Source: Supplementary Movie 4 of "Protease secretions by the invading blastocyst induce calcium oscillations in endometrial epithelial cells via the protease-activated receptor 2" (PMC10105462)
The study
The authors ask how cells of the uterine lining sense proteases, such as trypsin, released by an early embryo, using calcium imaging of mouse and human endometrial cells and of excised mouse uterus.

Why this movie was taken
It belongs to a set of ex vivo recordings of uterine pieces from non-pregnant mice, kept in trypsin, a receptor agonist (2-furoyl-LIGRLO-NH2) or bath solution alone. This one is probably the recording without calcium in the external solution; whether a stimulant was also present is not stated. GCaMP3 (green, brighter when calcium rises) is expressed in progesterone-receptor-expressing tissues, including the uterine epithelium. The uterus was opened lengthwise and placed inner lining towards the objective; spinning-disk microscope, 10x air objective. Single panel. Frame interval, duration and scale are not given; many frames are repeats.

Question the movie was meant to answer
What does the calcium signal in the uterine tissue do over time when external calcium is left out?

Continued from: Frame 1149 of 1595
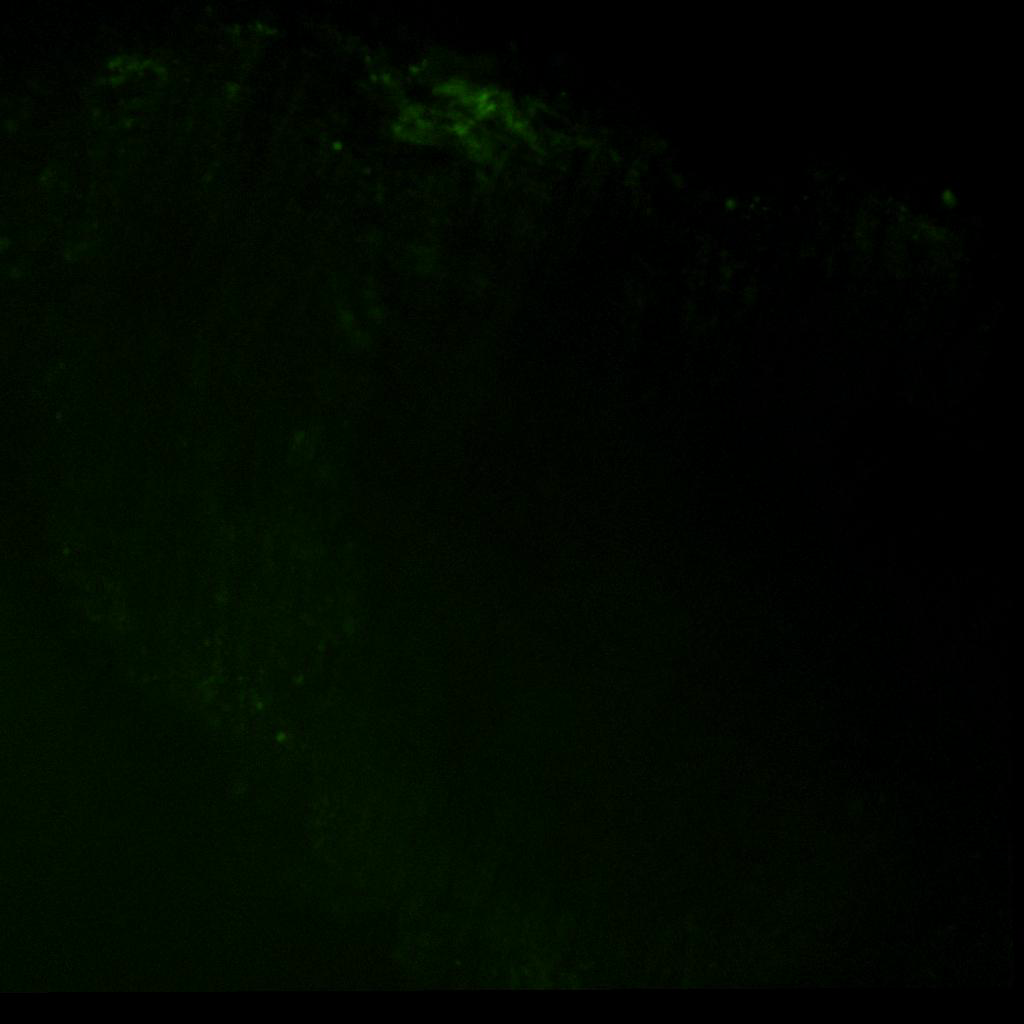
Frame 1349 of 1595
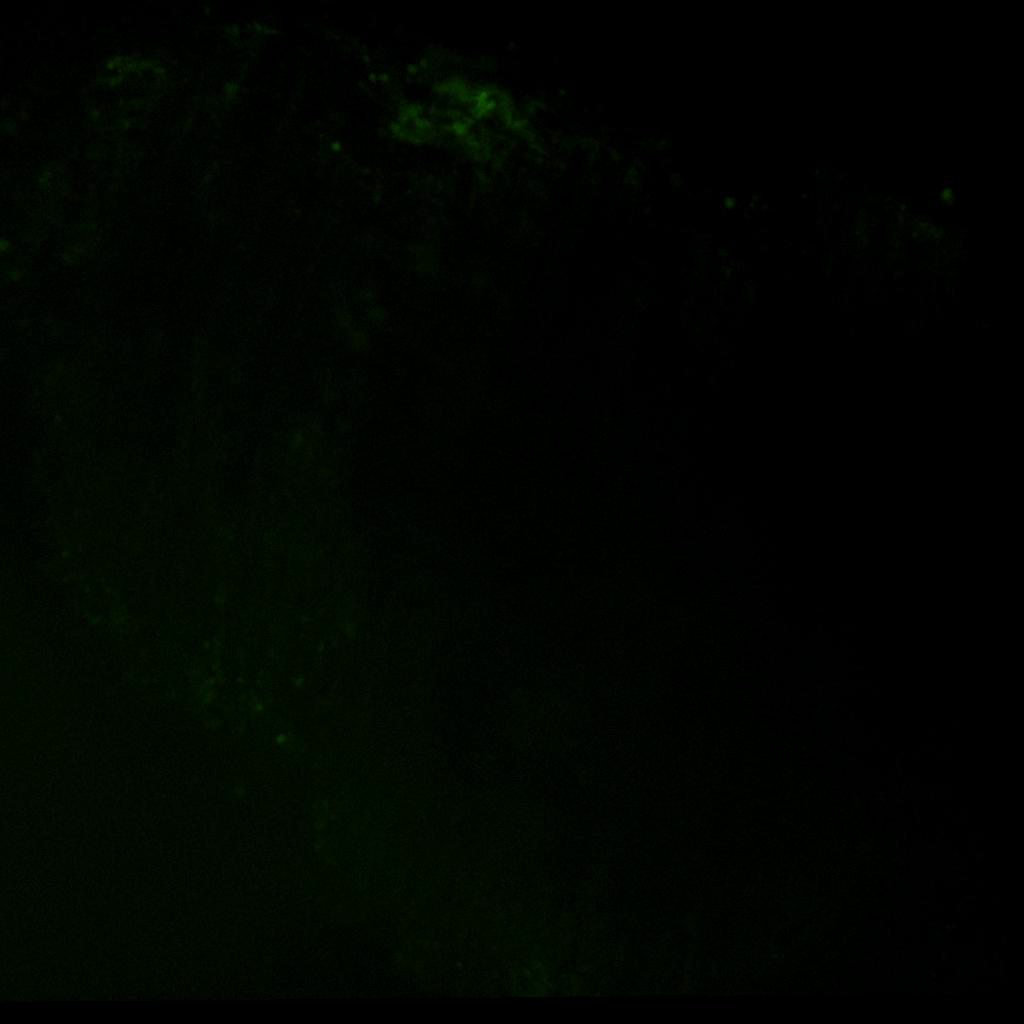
The uterine piece is close to silent. A faint, slow flash appears in the cell just below the upper fold near frame 1285, its weakest so far and long after its previous one, and no wave crosses the tissue. Declining, widely spaced events fit stores that cannot refill fully, but a bleached sensor would also hide activity, so silence at this brightness is weak evidence.

The diffuse GCaMP3 signal along the lower fold falls more than the bath beside it, so the broad tissue edge that stood out earlier almost disappears. Some of the loss therefore comes from the tissue itself, either calcium falling in deeper cells or the sensor bleaching, although the signal is now so dim that video compression could exaggerate the difference.

The compact cell at the lower fold's edge persists but loses about a fifth of its contrast, and the upper-fold group a little less. Both keep their shape and place, so gradual bleaching or sensor loss is at least as likely as falling calcium. Patches at the outer margin fade further.

The folds separate by no more than a few tenths of a percent, so any muscle relaxation or passive settling has nearly stopped.

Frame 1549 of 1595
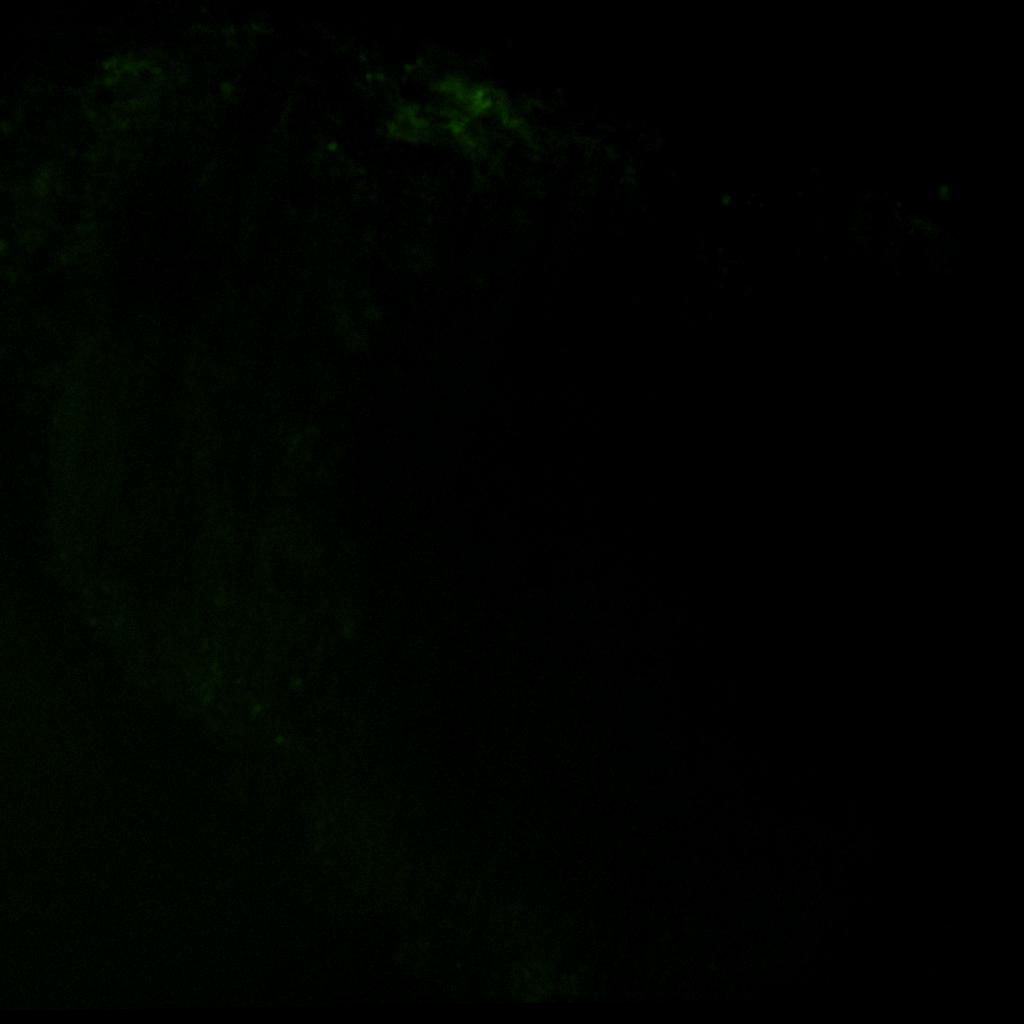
Most of this stretch continues the uterine tissue's slow fade, and then a broad rise begins. One ridge cell flashes near frame 1387. From about frame 1515 the upper corner starts to brighten, by frames 1530 to 1540 the streaked flank below it follows, and by about frame 1546 the first brightening reaches the lower fold. The corner's signal has doubled by then, while the bath stays flat. The cells and streaks hardly shift and the upper-fold group keeps its fine detail, so a focal change does not easily explain this ordered spread. It looks like a calcium rise passing through connected tissue. The streaks suggest smooth-muscle bundles, but stretched epithelial or stromal folds could look alike. A fluid change sweeping across the piece could also trigger cells in sequence, and nothing in the movie reports the trigger.

Before the rise, the bath beside the lower fold darkened more than the tissue, so the fold's edge stands out again. Much of the earlier fade is probably background and cannot be read as store depletion.

The compact cell at the lower fold's edge loses nearly half its contrast but persists. The upper-fold group dims, then regains a little during the rise. The folds barely change their separation, so no contraction accompanies the rise so far.

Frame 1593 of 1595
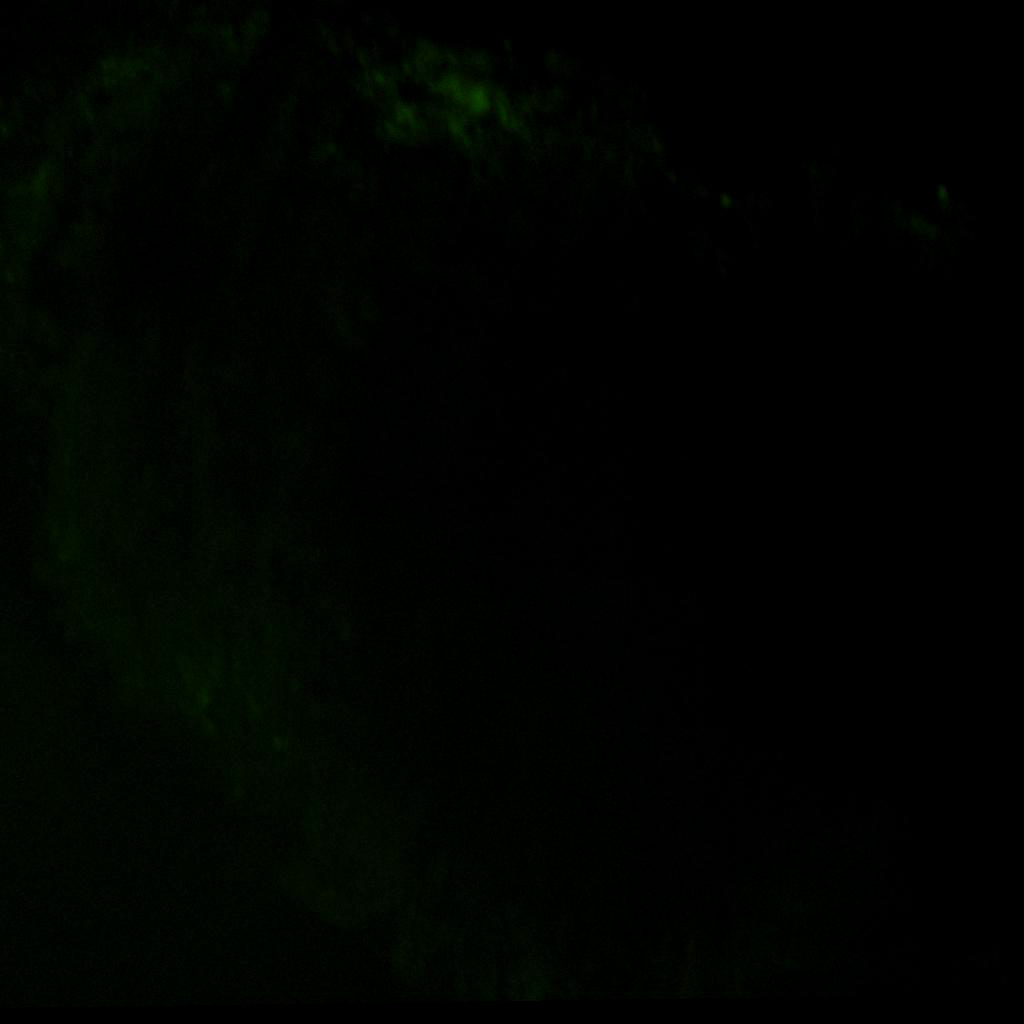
The broad rise in the uterine tissue keeps growing and spreading, which is the largest tissue-wide increase in GCaMP3 signal in this recording. The flank reaches well over half above its level before the rise, the lower fold climbs after it, and near frames 1570 to 1585 signal also appears in the tissue at the far end beyond the lower fold. The bath gains far less. The sequence, corner, then flank, lower fold and far end, fits a slow calcium wave passing from cell to cell. A solution change reaching these regions in turn is the main alternative.

The cells stay within a few thousandths of the field of where they were, and the upper-fold group keeps its fine detail through frame 1591, so defocus is a poor explanation for the rise. The folds do not draw together, so no shortening shows that muscle contracted. The streaks that brighten may still be muscle, perhaps too weakly activated or held too firmly to shorten.

Only at the very end does the tissue smear. The compact cell softens, the upper-fold group loses detail and the lower fold shifts slightly. This could be a sudden movement, a contraction beginning or a disturbance of the preparation. The recording stops before the rise recovers, so its duration, and whether stores or entry supply it, remain unknown.

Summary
The opened mouse uterus exposes luminal epithelium above glands, stroma and muscle, and GCaMP3 reports calcium in its progesterone-receptor-expressing cells. In other work, trypsin activates PAR2, stored calcium is released, and entry from outside sustains the signal; in human uterine epithelial cells without external calcium, trypsin gave a single transient and no oscillations (PMC8381647).

In this movie most of the tissue grows dimmer until about frame 1500, and the surrounding bath darkens too. Against that fade, scattered single cells, mainly along the epithelial-looking ridge below the upper fold, flash for about 10 to 25 frames and recover, from frame 82 to about frame 1390. Several do so repeatedly, and their flashes become weaker. The folds creep apart by roughly 8% in total, mostly before frame 949, then almost stop. From about frame 1515 a broad rise starts in the upper corner, spreads down the flank to the lower fold and reaches the far end by about frame 1580. It has not recovered when the movie ends.

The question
The movie answers the question partly. The uterine tissue shows a slow overall decline in signal, sparse recurrent transients in a minority of cells, and a late spreading rise. Single cells brighten while their neighbours stay steady (frames 82, 166, 484 and 832), so their flashes are not explained by focus or lighting. The late rise keeps its structure in place and leaves the bath nearly flat, so it is probably a real calcium rise. How much of the slow decline is falling calcium remains unclear, because bleaching and falling background contribute. The other recordings of this set show more and brighter flashes, but their conditions are not labelled and their brightness differs. The calcium-free condition is only probable and any stimulant or solution change is unknown, so neither the sparseness nor the late rise can be assigned to the missing calcium.

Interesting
First, the late rise travels in order from corner to flank, lower fold and far end (frames 1515 to 1593), with no shortening of the tissue. A cell-to-cell calcium wave or fluid arriving across the piece could cause it. I am confident of the order, not of the cause. A dye in the perfusate, gap-junction or ATP-receptor blockers and a longer recording would separate these.

Second, ridge cells fire repeatedly. The one just below the upper fold does so near frames 253, 337, 430, 490, 592, 847, 1030 and 1285, with intervals that mostly lengthen and flashes that shrink. This fits stores running down without refilling, but bleaching also shrinks flashes, and residual calcium outside could keep them going. I am confident of the repeats, less of the run-down. A ratiometric sensor, calcium chelation with EGTA, thapsigargin and calcium add-back would test it.

Third, the compact cell at the lower fold's edge more than doubles its contrast between about frames 600 and 850, without pulsing, then fades slowly while still visible past frame 1349. It may be losing calcium control or may have come into focus, which is at least as likely. Z-stacks with a viability dye would decide.

